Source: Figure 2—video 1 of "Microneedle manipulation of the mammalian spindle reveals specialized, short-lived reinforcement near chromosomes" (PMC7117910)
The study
The authors adapt microneedle manipulation to dividing mammalian cells. They use a fine glass needle to push or pull on the spindle inside living PtK2 cells (rat kangaroo kidney epithelial line) while filming it, to test how kinetochore-fibers (k-fibers, the microtubule bundles joining chromosomes to the spindle) are mechanically held in the spindle.

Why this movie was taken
It is an example from the short-pull set, with no drug or RNAi treatment. In a metaphase cell, the needle is placed beside an outer k-fiber and moved away from the spindle, roughly perpendicular to the pole-pole axis, over about 12 s (on average 1.8 µm in this set). Grey is GFP-α-tubulin (microtubules); chromosomes are not labelled. The white circle is drawn on to mark the needle's position. Single panel, one spinning-disk confocal plane. The clock is min:sec, 00:00 to 00:11; the caption gives 4 frames per second (the methods say an image every 120 ms). Scale bar 5 µm.

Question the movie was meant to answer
When one outer k-fiber is pulled for several seconds, how do that fiber and the rest of the spindle respond?

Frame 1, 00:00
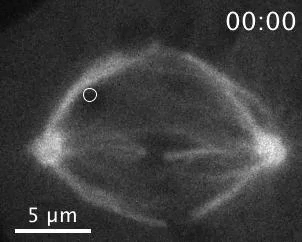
This PtK2 spindle is in metaphase, holding its chromosomes between two poles with opposing k-fibers. Each k-fiber is a bundle of microtubules with minus ends gathered toward a bright, tubulin-dense pole and plus ends embedded in a kinetochore. The chromosomes are unlabelled, so they show only indirectly: facing fibers end near the equator with a gap between them, clearest in the central pair and in the outer pair opposite the needle, where sister kinetochores and chromatin presumably sit. The fainter haze between k-fibers is probably non-kinetochore microtubules, some of which, in HeLa and PtK1 cells, bridge sister k-fibers and carry PRC1 (PMC4728446).

The poles lie about 14.3 µm apart and the outer k-fibers arch between pole and equator, a shape expected of flexible bundles under compression and held at their ends. The needle sits just inside one outer k-fiber, about 4 µm from its pole, and that fiber shows no kink beside it, so this serves as the near-unloaded reference. One feature of the reference matters: the fiber's last, fainter micrometer or so before its equatorial end already angles outward, by roughly 20° relative to the stretch before it.

An outward pull will test where the fiber is anchored. If it is held only at its ends, it should pivot there and bend freely between; lateral anchorage along its length would keep some stretches in place and confine the bending.

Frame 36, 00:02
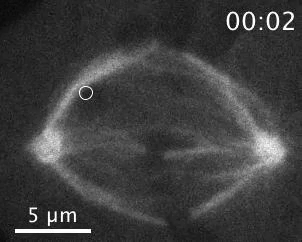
The spindle is still taking up the first, small part of the pull, and its architecture is almost unchanged. The needle has advanced only about 0.3 µm, more toward the pole than outward, and it now lies against the inner face of the outer k-fiber. At most, the fiber has shifted outward by a fraction of its own width there, keeping a smooth arch beside the needle with no new kink. So far the load is probably absorbed by slight flexing of the bundle, although much of the movement may simply have closed the remaining gap.

The pole on the needle's side is displaced outward by perhaps 0.1 to 0.2 µm, too little to separate from drift. The opposite pole, the central k-fibers and the outer pair on the far side hold their arrangement, and the fiber's equatorial end stays near its sister. No detachment or spindle-wide deformation is visible, but a load this small cannot yet distinguish end-only from lateral anchorage.

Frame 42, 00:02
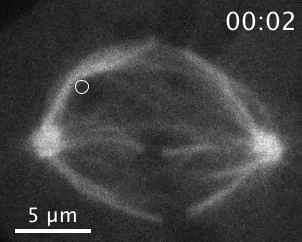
The outer k-fiber is now clearly loaded and begins to bend locally. The needle jumps about 0.5 µm outward and poleward between two consecutive images, about a quarter of a second apart, and the bundle's smooth arch has sharpened into a blunt bend where the needle presses, with straighter stretches on either side. The turn across this region rises from about 40° before the pull to about 46°. Its microtubules are probably flexing together, since the bundle shows no visible splaying or break.

The load also reaches beyond this fiber in that same quarter second. The near pole shifts about 0.4 µm, mostly outward, so the fiber's minus-end region stays coupled to it. The far pole, the central k-fibers and the far outer pair move only about 0.2 to 0.3 µm, and the spindle tilts by nearly 1°. Slow drift could not produce so abrupt a shift, and a jolt of the whole specimen should not fall off with distance from the needle, so this motion is most likely transmitted mechanically. The fiber's equatorial end shifts along with its sister, keeping their spacing, as expected if that end remains held. This bend alone does not yet separate lateral anchorage from anchorage only at the ends.

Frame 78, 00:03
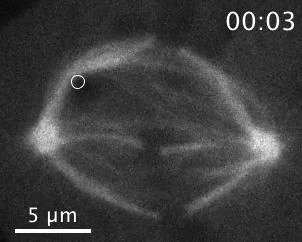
The outer k-fiber keeps bending around the needle, while part of the pull is taken up by the spindle moving with it. The needle advances about another 0.4 µm, outward and poleward, mostly in one step about two-thirds of the way through this interval. The fiber's pole-side stretch turns slightly steeper and the stretch just past the needle flattens by about 5°, so the bend between them tightens to roughly 55°. The bundle stays continuous, which suggests its microtubules are flexing rather than breaking or slipping out.

The near pole follows by about 0.3 µm, while the far pole and central fibers shift roughly 0.1 to 0.2 µm. This graded motion supports the earlier impression that load passes through the pole into the whole spindle. Sister fiber ends keep their spacing within measurement error. Beside the needle the fiber moves outward by about 0.3 µm, but near its equatorial end by only about 0.1 µm, so the deformation fades toward the chromosomes. That is compatible with lateral anchorage there, probably through non-kinetochore microtubules, but an end held at the kinetochore would also move least.

The untouched central k-fiber on the near pole's side has also become distinct, as one shallow outward arch. Fainter oblique strands elsewhere in the half-spindle become clearer too, so a slight change of focal plane probably explains much of this.

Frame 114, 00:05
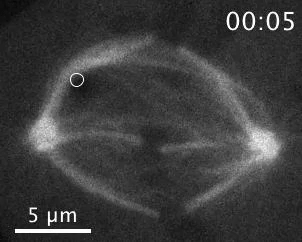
The pull nearly pauses here, and the spindle catches up with the needle, so the outer k-fiber keeps its bend but eases slightly. The needle gains only about 0.15 µm over more than a second. The near pole, far pole, central fibers and opposite outer pair all move roughly 0.1 to 0.2 µm the same way, and the pulled fiber's equatorial half moves outward by up to 0.3 µm, more than the part beside the needle. The bend accordingly relaxes from about 55° to about 50°. This could be a slow mechanical response of the spindle and its surroundings to the earlier step, though slow drift could contribute to the shared motion.

The deformed fiber does not slip off the needle, and both ends keep their places relative to the pole and the sister fiber. Its anchorage therefore shows no visible failure over this second or so.

A faint strand runs from the inner side of the bent fiber's equatorial half, past the chromosome gap, to the sister fiber. It was already present, more weakly, in the earlier images. It is probably a bridge of non-kinetochore microtubules, a candidate for lateral support near the chromosomes. It lies about 1 µm inward of the fiber ends, however, farther than the roughly 0.24 µm measured between bridging fibers and kinetochores in HeLa cells (PMC4728446), so it could be another bundle. Whether it carries load is not shown.

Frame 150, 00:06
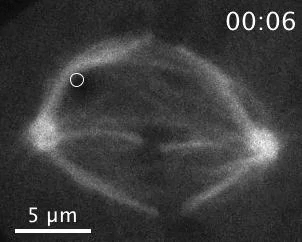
The outer k-fiber stays bent under a nearly steady load, with no sign that its anchorage is giving way. The needle wavers by only about 0.1 µm and ends where it began. The fiber keeps its bend beside it, with the pole-side stretch steep and the equator-side stretch in almost the same orientation. Both poles and the other k-fibers shift by no more than 0.1 to 0.2 µm, too little to separate from drift or spindle fluctuation.

The bundle therefore neither visibly softens around the needle nor pulls free at either end over this second. In mammalian cells, k-fiber microtubules typically last for minutes (half-life about 2.5 min in HeLa, PMC9398449), so turnover should hardly remodel the bundle in this time. Crosslinkers can rebind faster, but any such exchange here has not released the shape.

The candidate bridging strand is still there. Its contrast differs little from the previous note's once the image-to-image noise is allowed for, so it gives no sign of a bridge being built or lost while the load is steady.

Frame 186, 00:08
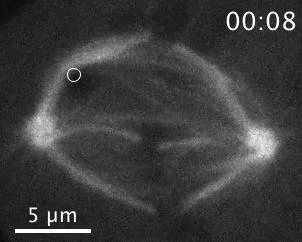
The pull resumes gently, and the spindle's anchorage holds: the outer k-fiber stays bent as its whole half-spindle shifts with the needle. The needle gains about 0.4 µm outward and poleward, more than half of it in a single quarter-second step midway through the interval, and is then nearly still. The near pole and the fiber's equatorial end each follow by roughly 0.2 to 0.25 µm and the far pole by about 0.2 µm. The pulled fiber moves outward by a similar 0.2 to 0.3 µm along its whole length, so this step mostly carries the spindle along and tightens the bend by only about 3°. Its sister's end shifts along, keeping their spacing and giving no sign of detachment.

The central k-fiber on the near pole's side keeps the outward bow it has shown since about 00:03, with an arch height close to 0.4 µm that has grown only marginally here. It is not touched by the needle, so a small load could be reaching it through the tilting pole or through crosslinks, but a change this slight could equally be fluctuation or focus. The loaded fiber's equator-side stretch hardly reorients in this interval, which fits a half-spindle moving as a unit and does not by itself show lateral support.

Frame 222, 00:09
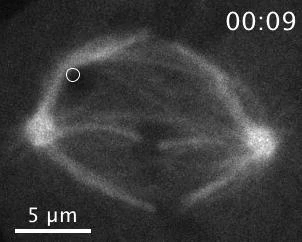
The spindle is essentially holding under a sustained load, with the pulled k-fiber still bent around the needle. The needle creeps by less than 0.1 µm, and the poles and other fibers shift by about 0.1 µm at most, within drift. The bend stays at about 50°. Neither end of the fiber visibly pulls free, so its connections, including any dynamic crosslinkers, have not let the shape relax.

Beyond the needle, the equator-side stretch does not keep arching in one direction. Its bright core runs nearly straight and then turns outward again close to the chromosomes. A bundle free to pivot at both ends and pushed at one point should curve the same way throughout, so a reversal appearing under load would favor lateral restraint near the kinetochore. Here, though, the final stretch keeps about the outward angle it had before loading. It cannot be read as a response to the pull, although its persistence is what a held end would show. In HeLa and PtK1 spindles, a bridging fiber on the inner side of the sister k-fibers joins them near the kinetochores and is modelled to shape them there (PMC4728446); an overlapping bundle could give the same appearance.

The untouched central k-fiber on this side keeps its outward bow, making a brief fluctuation a less likely explanation.

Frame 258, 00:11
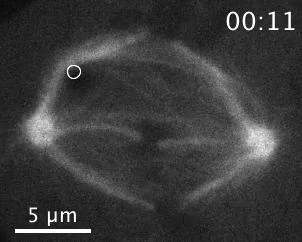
The outer k-fiber holds its shape to the end of the movie, and its anchorage still shows no failure. The needle's mark moves about 0.2 µm outward and slightly toward the equator, but the fiber itself moves by less than 0.1 µm along its length, and the dark shadow around the needle barely moves. Little further load seems to be applied, and the bend stays at about 50°. Both poles stay within about 0.1 µm of their positions, and the fiber's equatorial end keeps its place beside its sister.

Past the needle, the bundle flattens and then turns outward again toward the chromosomes, at much the same angle as before the pull, so this shape does not strengthen the case for lateral restraint. The faint strand toward the sister fiber is still present, about as clear as a second earlier. It is in a plausible place for a bridge, but nothing shows that it has been recruited or is carrying load.

Over roughly 1.7 to 1.8 µm of needle travel, the k-fiber took up its bend within the first 3 s or so. Afterwards the spindle mainly moved and tilted with the needle, without visible breakage or detachment. The far outer pair was carried along but kept its arrangement, so the pulled fiber is well coupled to the spindle as a body while the bending stays local. Testing whether PRC1-dependent bridges provide that hold would require removing them.

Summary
This metaphase spindle holds its chromosomes with opposing k-fibers, flexible microtubule bundles anchored at a pole, at kinetochores, and probably to neighboring microtubules. At 00:00 the needle lay inside a smoothly arched outer k-fiber. By the second 00:02 note the fiber had a blunt local bend, formed in about a quarter of a second. The bend was sharpest at 00:03 (about 55°, against 40° before the pull), eased to about 50° as the spindle caught up by 00:05, and stayed there. A further pull just before 00:08 moved the spindle more than it bent the fiber.

The needle travelled about 1.8 µm by its mark, perhaps slightly less by its shadow. The near pole followed by about 1.4 µm and the far pole by about 0.8 µm, while pole-to-pole distance stayed near 14.3 µm. The spindle therefore mostly translated and tilted by about 3°, leaving only about 0.5 µm of needle motion relative to the near pole. The far outer pair also moved by more than 1 µm. The poles jumped in the same images as the needle, so much of this is mechanical; slower motion during pauses may include drift. No fiber visibly broke or detached.

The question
The movie answers partly. The pulled k-fiber bends around the needle while both ends keep their connections, and the rest of the spindle moves and tilts with little change in architecture (compare 00:00, 00:05 and 00:11). Its equatorial end stays about 1.8 µm from its sister's end. The bundle is thus flexible but firmly held for several seconds.

Whether lateral anchorage holds it near the chromosomes is not settled. The outward turn past the needle fits a held stretch, but its final segment had about the same angle at 00:00, so it is not a response to this pull; a bridge junction or an overlapping bundle could explain it. During the main bending, the fiber moved about 0.3 µm beside the needle and only about 0.1 µm near its equatorial end, which end anchorage alone could also give. One cell, without an unpulled control, cannot exclude drift or identify the anchor.

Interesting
1. The spindle tilts without lengthening. Load on one fiber may rotate it as a coherent body against weak astral or cytoplasmic resistance. Stepwise motion with the needle makes a mechanical cause likely. In another cell of this study, pulled for about 60 s, the pole axis turned by roughly 20°. Tracking after needle release, with cortical markers and unpulled controls, would test this.

2. The untouched central k-fiber on the near pole's side becomes distinctly arched by 00:03 and remains so to 00:11, its arch height growing only from about 0.3 to 0.4 µm. Pole tilt or crosslinks might transmit load to it. Confidence is low, because other faint strands sharpened at the same time and focus could reveal an existing curve. Fast three-dimensional imaging and pulls on different fibers would help.

3. A faint strand links the pulled fiber's equatorial half to its sister throughout, weakest before the pull and clearest around 00:05. It could be a bridging fiber that keeps the sister ends together, like those described in PtK1 cells (PMC4728446). Confidence is low for a load-bearing role, since its contrast does not follow the load and it lies about 1 µm inward of the fiber ends. Labelling PRC1, cutting the strand by laser during a pull, or depleting PRC1 and measuring curvature and sister spacing would test it.

